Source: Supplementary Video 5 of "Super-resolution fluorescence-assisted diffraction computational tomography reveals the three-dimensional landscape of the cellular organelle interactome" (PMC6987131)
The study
The authors combine label-free 3D optical diffraction tomography (ODT), which maps refractive index, with 2D super-resolution fluorescence (Hessian SIM), and image the same live cells with both.

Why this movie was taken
It is one of a series in which one fluorescent marker at a time is compared with the ODT image. A live COS-7 cell is stained with LipidSpot 488, a dye that accumulates in lipid droplets. Left panel: LipidSpot 488 fluorescence (greyscale). Middle: ODT; brighter means higher refractive index (scale bar Δn -0.013 to 0.027). Right: apparently the overlay, with fluorescence in red on the ODT image. The movie opens on a wide view (scale bar 5 µm) and ends on an enlarged view (scale bar 1 µm); the clock may restart between them. An ODT plus SIM cycle takes about 1.5 s, followed by a pause of about 3.5 s, so about 5 s between time points. The printed clock, read as min:s, runs from 00:00 to 04:30. No other treatment is stated.

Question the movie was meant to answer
How do the structures seen by ODT compare in position, shape and movement with the LipidSpot 488 signal over time?

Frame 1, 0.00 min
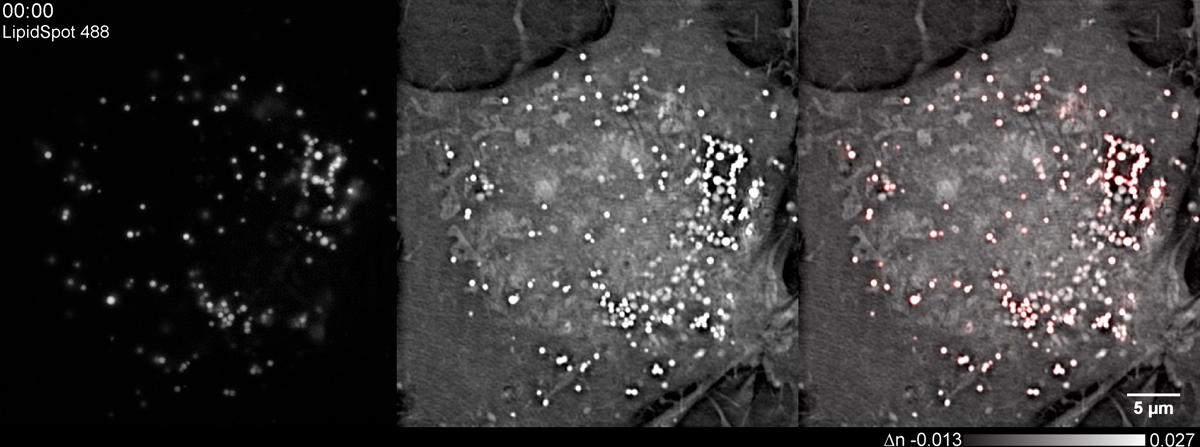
This COS-7 cell stores neutral lipid, mainly triacylglycerol and sterol esters, in droplets that bud from the endoplasmic reticulum under a phospholipid monolayer. In other work, droplets grow by lipid synthesis or coalescence, shrink by lipolysis or lipophagy, and ride microtubules with kinesin and dynein. Their densely packed lipid bends light more than watery cytosol, so ODT should reveal them without dye, while LipidSpot 488 marks the lipid chemically. The experiment asks whether the two signals report the same bodies and whether they stay together as the droplets move.

The cell already holds many small, round droplets, mostly about a micrometre or less across. Some are scattered singly through the cytoplasm; others crowd into a tight cluster on one side and a looser arc below it, perhaps gathered near the nucleus. Most of the brightest ODT bodies carry LipidSpot signal, which supports their identity as droplets. Between the clusters, dimmer round bodies show little or no LipidSpot; they may be droplets outside the SIM focal plane, or lysosomes or endosomes. The dark gaps within the tight cluster may be partly ODT halo rather than vacuoles. Paler, worm-like structures lacking the dye are probably mitochondria. A single frame cannot show movement or turnover.

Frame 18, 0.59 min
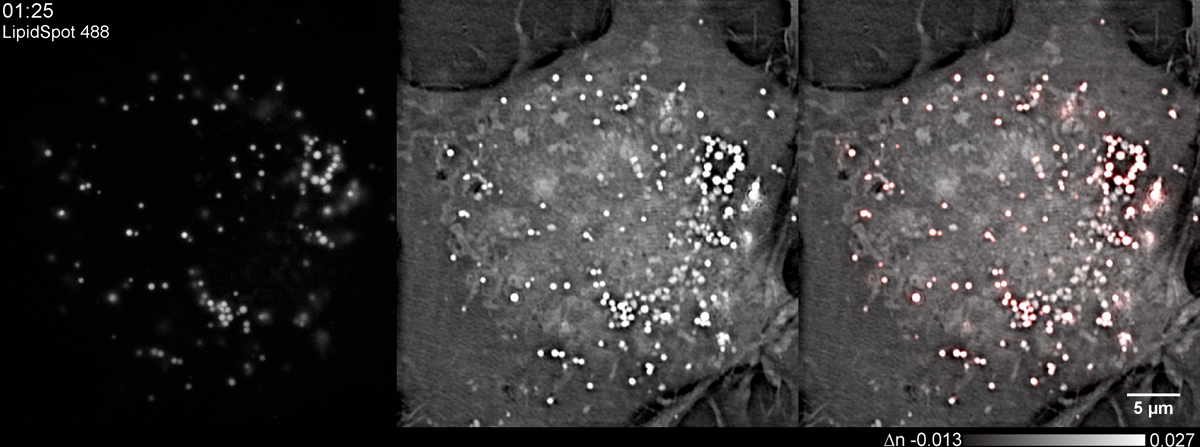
Over these 85 seconds, the cell begins to join droplets inside its crowds while the rest of its store only jostles. In the tight cluster, two touching droplets on the side facing the cell centre become one larger, brighter droplet between 00:30 and 00:35, and a small droplet probably joined a bigger neighbour by 00:20. In the arc's clump another pair becomes one at 00:40 to 00:45, and just below the cluster several LipidSpot spots collapse towards one by 01:20. The cluster's squarish outline rounds without dispersing. Total LipidSpot signal stays within about a tenth of its start, so lipid is being repackaged rather than visibly made or consumed.

Most droplets that can be followed shift by less than half a micrometre, so they are probably tethered to ER or trapped by crowding. Toward the lower periphery neighbours are more mobile: a loose group settles into a short row, and a trio opens out. One peripheral pair swings around and overlaps by 01:10; its LipidSpot spot brightens but hardly widens, so one droplet probably lies over the other.

LipidSpot stays with the bright ODT bodies as they move, strengthening their shared identity. The dim bodies between clusters remain largely unlabelled.

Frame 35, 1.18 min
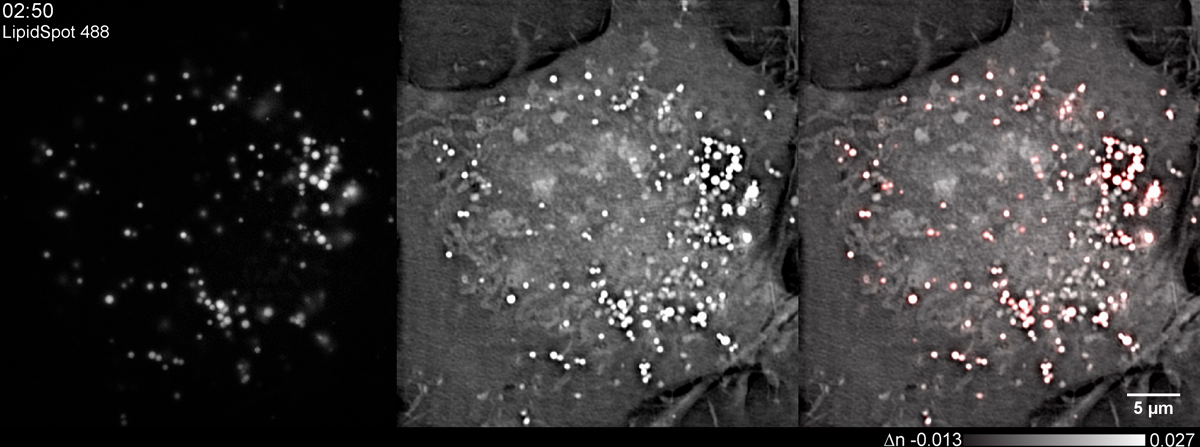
Droplets keep coalescing inside the clusters while peripheral ones gather. At the ring's lower corner two neighbours become one between 01:30 and 01:35; LipidSpot width grows from 0.54 and 0.69 µm to 0.74 µm, close to the 0.79 µm that conserved volume predicts, and the product lasts to 02:50. In the same 5 seconds a pair at the ring's upper corner also merges. In the arc, three further pairs join by 02:00.

The overlapping peripheral pair separates again at 02:00, so it had been stacked in depth; a brighter spot alone does not prove fusion. That pair then docks against the trio to form a compact chain by 02:10, still resolvable to 02:50. Shared tracks or ER contacts may hold it, though neither is labelled. Near the lower edge, a previously still droplet moves about 2.7 µm outward between 02:40 and 02:50 and stops beside another, which favours a motor-driven run over jostling. Most other droplets barely move.

Beside the ring, a hazy pair becomes one broad round ODT body at 02:15 to 02:20 while LipidSpot brightens but stays blurred, probably another fusion, partly out of SIM focus.

The dim bodies between clusters still show little LipidSpot, although droplets out of focus elsewhere leave a haze, which tilts me toward endosomes or lysosomes.

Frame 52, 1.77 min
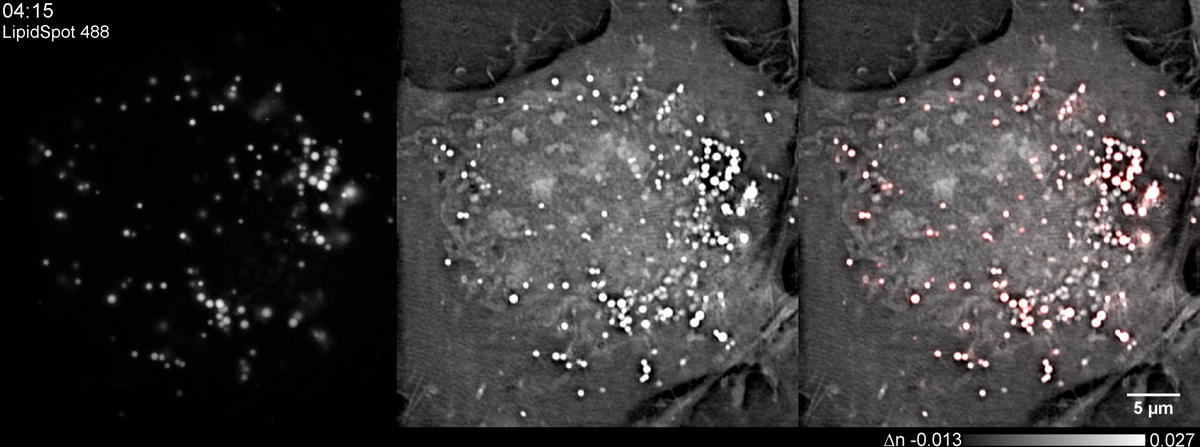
The cell's crowded droplets go on merging in several places, while most others stay put. In the peripheral chain, two of the three upper droplets are replaced by one larger droplet between 03:00 and 03:05, so the chain bends and tightens partly because it loses a member; its lower pair only swings. At the arc's outer end, two small droplets join by 03:20, and the product takes in a third between 03:45 and 03:50, widening from 0.60 to 0.68 µm in LipidSpot. What remains is a slanted pair of large, touching droplets. Two pairs beside the arc's clump also merge by 03:20 and 03:30. The ring persists unchanged in number, so contact alone does not force joining.

Exchange continues at the margins. Of two small droplets between the arc and the chain, the one already hazy in LipidSpot vanishes between 03:45 and 03:50, probably by moving in depth or joining a neighbour, while the other shifts about half a micrometre and stays. At the outermost pair, one droplet leaves at the field edge by about 02:55 while its partner remains. Another outer droplet brightens in ODT while its LipidSpot weakens, probably by changing depth.

The dim bodies rearrange among themselves yet remain nearly unlabelled, so refractive index alone does not establish that they are lipid droplets.

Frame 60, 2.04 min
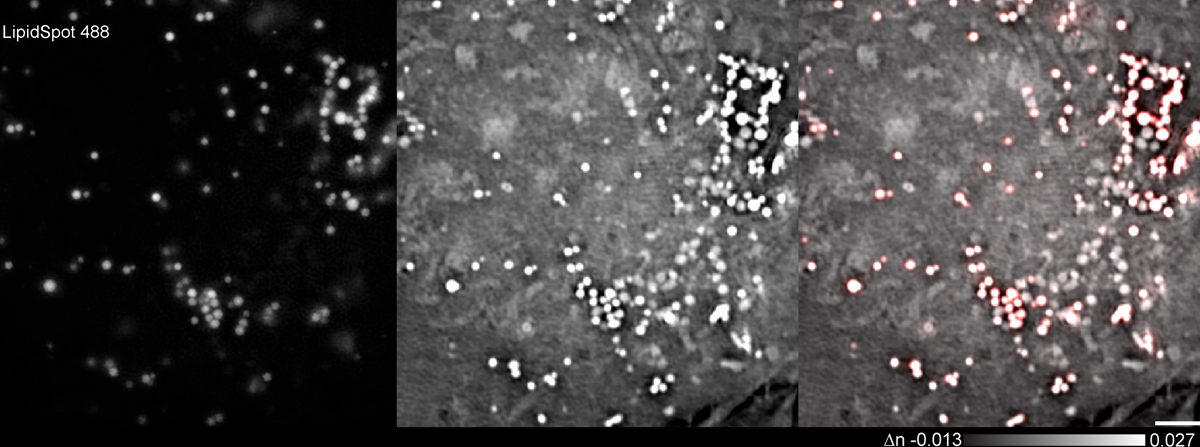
The cell's droplets stay where they are through 04:30: the peripheral chain and central droplets hardly move in these last 15 seconds, one side of the ring straightens slightly, and no further fusion or loss is clear. The abrupt return of the square cluster and the peripheral trio is not the store reorganising. The droplets match their arrangement at 00:20, so the movie has jumped back for its enlarged view, and nothing moves as it magnifies.

Seeing the two states back to back shows what four minutes did to the store: the ring now holds fewer separate LipidSpot spots (roughly 18, down from about 23), some of them larger. Its change of outline therefore reflects members joining as well as shifting.

Magnified, the cluster and the arc's grape-like clump resolve into touching droplets of unequal size, most carrying LipidSpot. Greyer bodies just below the square carry little dye, like those between clusters. Conversely, a few central LipidSpot spots have only faint ODT contrast, perhaps very small droplets or ones at another depth.

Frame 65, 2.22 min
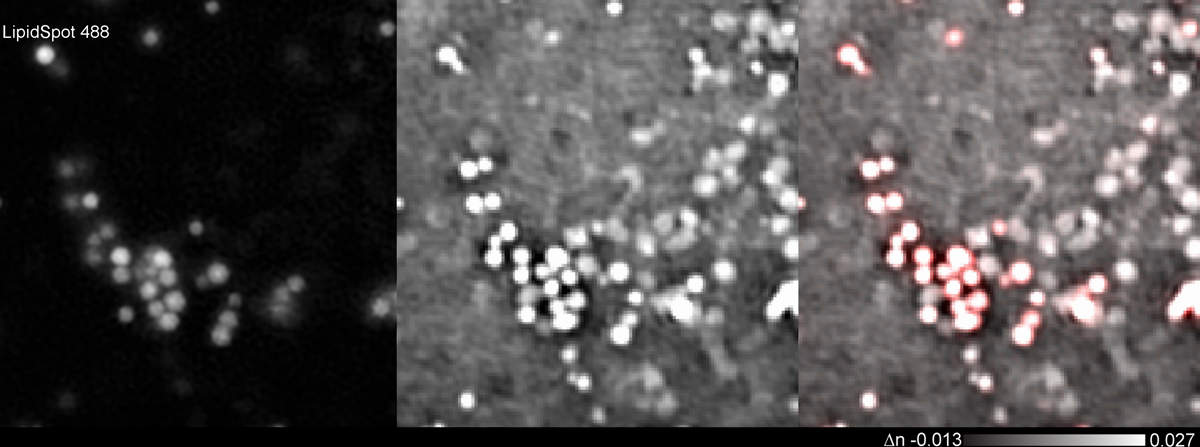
The cell's droplets show no visible movement over this stretch: the arc's clump keeps every neighbour in place as the view enlarges, so this is one moment magnified and says nothing about transport or turnover.

The magnification does sharpen identities. In the clump, touching droplets of unequal size each carry LipidSpot and remain separate, as their phospholipid monolayers would allow. Beside it, a ragged bright body overlies several blurred LipidSpot spots, so it is probably overlapping droplets, perhaps at different depths.

Among the nearly unlabelled bodies, one is a curved rim around a darker centre, unlike a solid lipid droplet. It could be an endosome or lysosome with a watery lumen, or a curled mitochondrion; a hooked thread nearby is probably mitochondrial. Yet some unlabelled round bodies are almost as bright as droplets, so this population may be mixed, and out-of-focus droplets remain possible. Above the arc, one clear LipidSpot spot still has only weak ODT contrast, more likely a depth mismatch than missing lipid.

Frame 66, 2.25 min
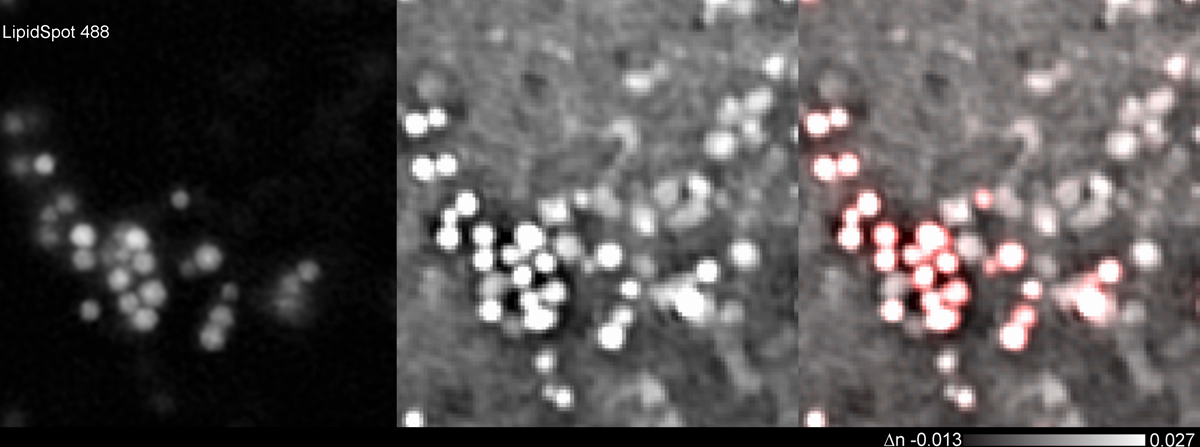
The droplets have not moved: every neighbour in the clump and the outlying pairs keeps its relative place as the view enlarges, so this is still a single moment and carries no information on transport, fusion or turnover.

The closer view does show that equally bright ODT bodies can differ in dye signal. In the two pairs at the arc's outer end, all four bodies have strong ODT contrast, yet one is clearly brighter in LipidSpot than the other three. These are probably droplets at slightly different depths, though unequal dye content is possible. Inside and beside the clump, a few greyer bodies with little dye touch labelled droplets; they may be out-of-focus droplets or endosomes or lysosomes in contact with them.

The LipidSpot rims in the overlay do not show dye confined to the phospholipid monolayer. LipidSpot alone appears as filled spots, as expected for dye in the lipid core; the saturated ODT signal hides their centres.

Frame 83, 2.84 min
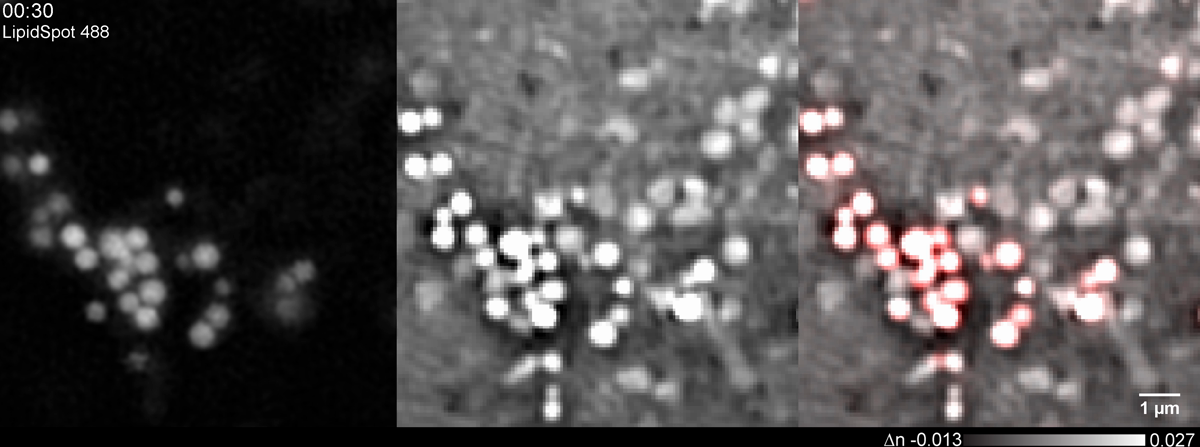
The droplets are moving again as the clock restarts at 00:00, and over 30 seconds the clump repacks while its neighbours stay together. Between 00:15 and 00:30 its upper droplets close up and the lower member of the adjoining pair swings inward. ODT joins several into one saturated mass, but LipidSpot still resolves separate spots, so this is tighter packing without evidence of fusion. The outer pairs barely shift, consistent with local tethering.

The small droplets below the clump are livelier, changing their spacing and forming a short column by 00:30. There, a broken LipidSpot spot sits beside a bright ODT body, probably because a droplet moved during or between the two exposures; two different bodies remain possible.

The hooked thread shortens and straightens, and pale rods nearby reposition, fitting mobile mitochondria. The curved rim now looks like several adjoining bodies, weakening my single-lumen reading.

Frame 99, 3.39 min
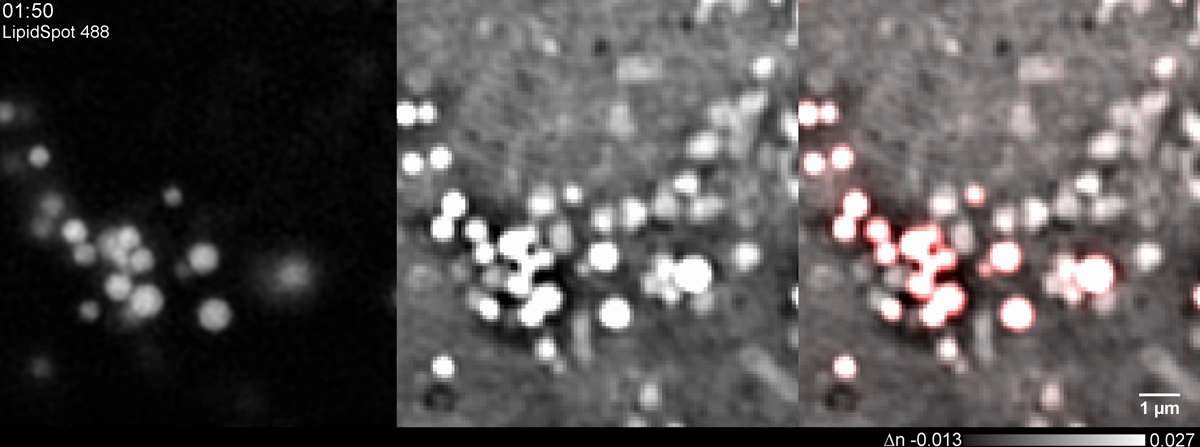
Droplets in contact are now coalescing, so the store is shifting toward fewer, larger droplets. Within the clump, two small neighbours become one by 00:45; at 00:40 their LipidSpot image is broken into stripes, as if they moved or merged during that exposure. In the adjacent chain a pair probably joins by 00:50. Beside the clump, a small droplet docked on a bigger neighbour is taken in by 01:00. In the clump again, two neighbours give way to a larger droplet at 01:25 to 01:30. The adjoining pair, in contact since the start, joins at 01:40: in that cycle ODT still shows two bodies while LipidSpot already shows one sphere, so the merger took no more than a second or two. LipidSpot width grows from 0.50 µm each to 0.66 µm, near the 0.63 µm expected for conserved volume, which argues against one droplet hiding behind another.

Such abrupt joining fits rupture of the monolayers between cores, with surface tension rounding the product, rather than gradual CIDE-type lipid transfer known elsewhere (PMC6468517); what triggers it, perhaps thin phospholipid cover or illumination, is unknown. Contact alone is not enough, since most clump members stay separate.

The blurred group farther along also rounds into a large ODT body by 01:45, probably another fusion, though out of SIM focus.

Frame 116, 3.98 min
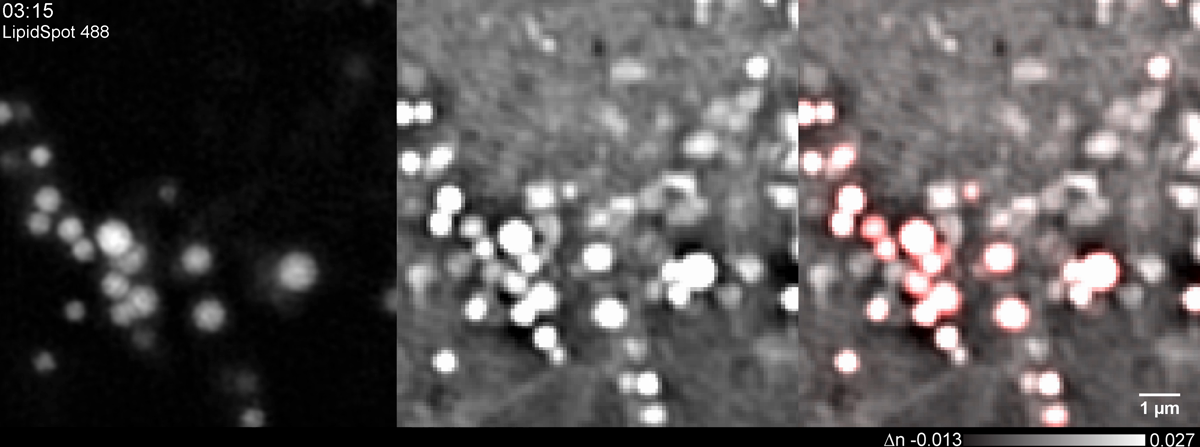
Droplet coalescence continues, but selectively. In the upper clump, neighbours that LipidSpot still separates at 01:55 give way at 02:00 to one larger, brighter round droplet in both signals. It persists to 03:15, so this is probably another fusion. The earlier enlarged droplets also stay single and round, supporting true merging over passing overlap. A small droplet that comes into view beside one of them probably rose from another depth. Yet the lower clump members and the adjacent chain remain in contact without joining, so probably only some contacts let the monolayers rupture.

The large ODT body farther along now sharpens from haze into a broad LipidSpot disc as it comes into SIM focus, confirming a big lipid droplet. Smaller bodies remain docked beside it.

Below the clump, a droplet brightens after 01:50. By 02:45 a second has entered at the field edge, then shifts about a micrometre in 10 seconds to sit beneath it; motor transport or jostling could do this.

The unlabelled bodies above bend into a curved rim around a darker centre by 03:00, favouring a remodelling mitochondrion, endosomes or lysosomes over lipid droplets.

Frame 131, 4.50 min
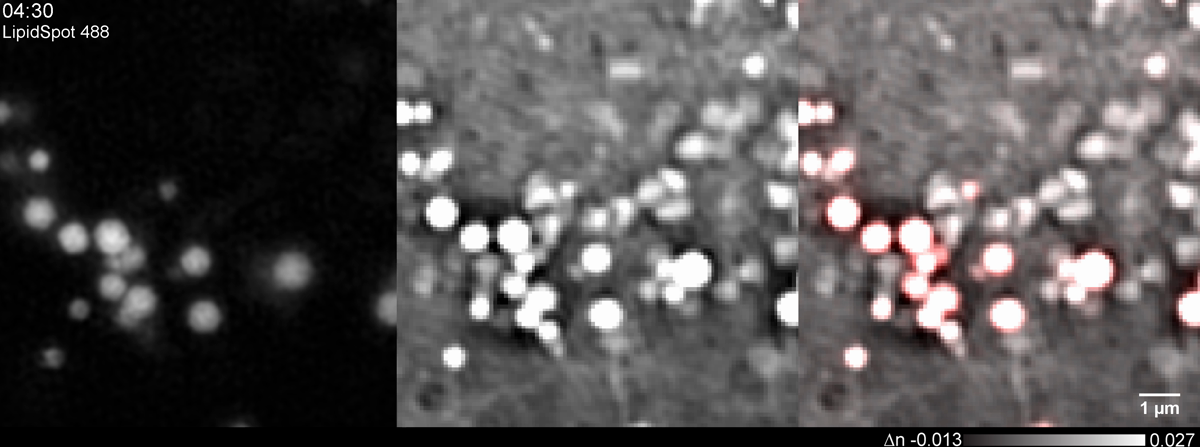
Two neighbouring droplet pairs coalesce within 15 seconds, continuing the shift toward fewer, larger droplets. Above the clump, two pairs still resolved by LipidSpot at 03:15 become single round droplets, the nearer by 03:20 and the farther by 03:30. At 03:20 ODT still shows the nearer pair as two bodies while LipidSpot shows one, so they joined between the two exposures of one cycle. Each product is wider than its parents (about 0.5 to 0.65 µm in LipidSpot), as volume conservation predicts, and lasts to 04:30, so these are convincing fusions. Two adjacent fusions so close together may reflect a shared local cause, such as thinning phospholipid cover or illumination, though coincidence is possible. Afterwards the clump and the droplets docked on the large body stay separate, again showing that contact alone is not enough.

The stacked pair below breaks up between 03:45 and 03:50: its upper droplet, already hazy in LipidSpot, disappears, while the lower one moves only about half a micrometre and remains at the field edge. The missing droplet probably changed depth or joined its neighbour. A thin, dye-free thread appears beneath a stationary droplet from about 03:55, probably a mitochondrion. The curved rim breaks into adjoining segments but stays unlabelled, so high refractive index alone still does not identify lipid.

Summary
This COS-7 cell stores neutral lipid in many small droplets, which crowd into clusters but also shift singly through the cytoplasm. Over four and a half minutes most droplets barely moved, usually less than half a micrometre. Peripheral ones regrouped, a compact chain formed by about 02:10, and one droplet made a run of about 2.7 µm in 10 seconds near the lower edge.

The main change was coalescence. In the arc, droplets merged at 00:45, 01:00, 01:30, 01:40, 02:00, 03:20 and 03:30, with further probable fusions in the chain by 00:50 and in a large out-of-focus body by 01:45. Elsewhere, the tight cluster merged members at 00:35 and twice at 01:35, changing from a square toward a rounder ring with fewer LipidSpot spots, and the arc's outer end and probably the peripheral chain also lost droplets to fusion after 03:00. Products were round, lasting and about as wide as conserved volume predicts. Many touching droplets stayed separate. Total LipidSpot signal showed no steady loss or large gain, so the lipid was mainly repackaged.

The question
The movie answers it clearly for bright, in-focus droplets and partly for everything else. Most of the brightest ODT bodies carry LipidSpot in matching positions and round shapes (wide 00:00 and 04:15), and both signals shift and enlarge together through fusion (enlarged 01:50 and 04:30).

LipidSpot sometimes separates touching droplets that saturated ODT merges. The large body is sharp in ODT but hazy in LipidSpot at 01:50, then becomes a clear LipidSpot disc, so depth explains some mismatches. Time explains others: at 01:40 and 03:20 ODT still shows two droplets while LipidSpot already shows one, because they joined between exposures, and fast movers appear striped or offset. Dim bodies between clusters stay nearly unlabelled, so refractive index alone does not prove lipid.

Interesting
Droplets coalesced repeatedly within minutes, each joining in seconds or less. I am confident of fusion; its cause is unknown. One overlapping peripheral pair brightened like a fusion but separated again at 02:00, so widening and persistence are needed as proof. In the companion film of a LysoView-stained cell, whose droplets are smaller, no such growth was found, so LipidSpot, this cell's larger and more crowded droplets, or its lipid load could matter. Scarce surface phospholipid is another candidate; in choline-starved p53-deficient liver cells, poor phosphatidylcholine supply allows coalescence (PMC10866454). Compare fusion rates by ODT alone, with and without LipidSpot and at graded light doses, then add choline.

Fusion was selective: some pairs merged while neighbours remained in contact. I am confident of the pattern, less so of true membrane contact. Differences in monolayer lipids or coat proteins could decide which contacts fail. Tagged perilipins and CIDE proteins, imaged in three dimensions, would test this; knocking out CIDE proteins would show whether they contribute.

Dye-poor bodies gather between the clusters, some nearly as bright as droplets. In the LysoView film, similar grey round bodies carry the lysosome dye, and in the MitoTracker film similar threads carry MitoTracker, so lysosomes or late endosomes, with some mitochondria, are likely here; defocused droplets remain possible for the brightest. LysoView and LipidSpot in the same cell, in distinguishable colours and through a focal series, would settle it.

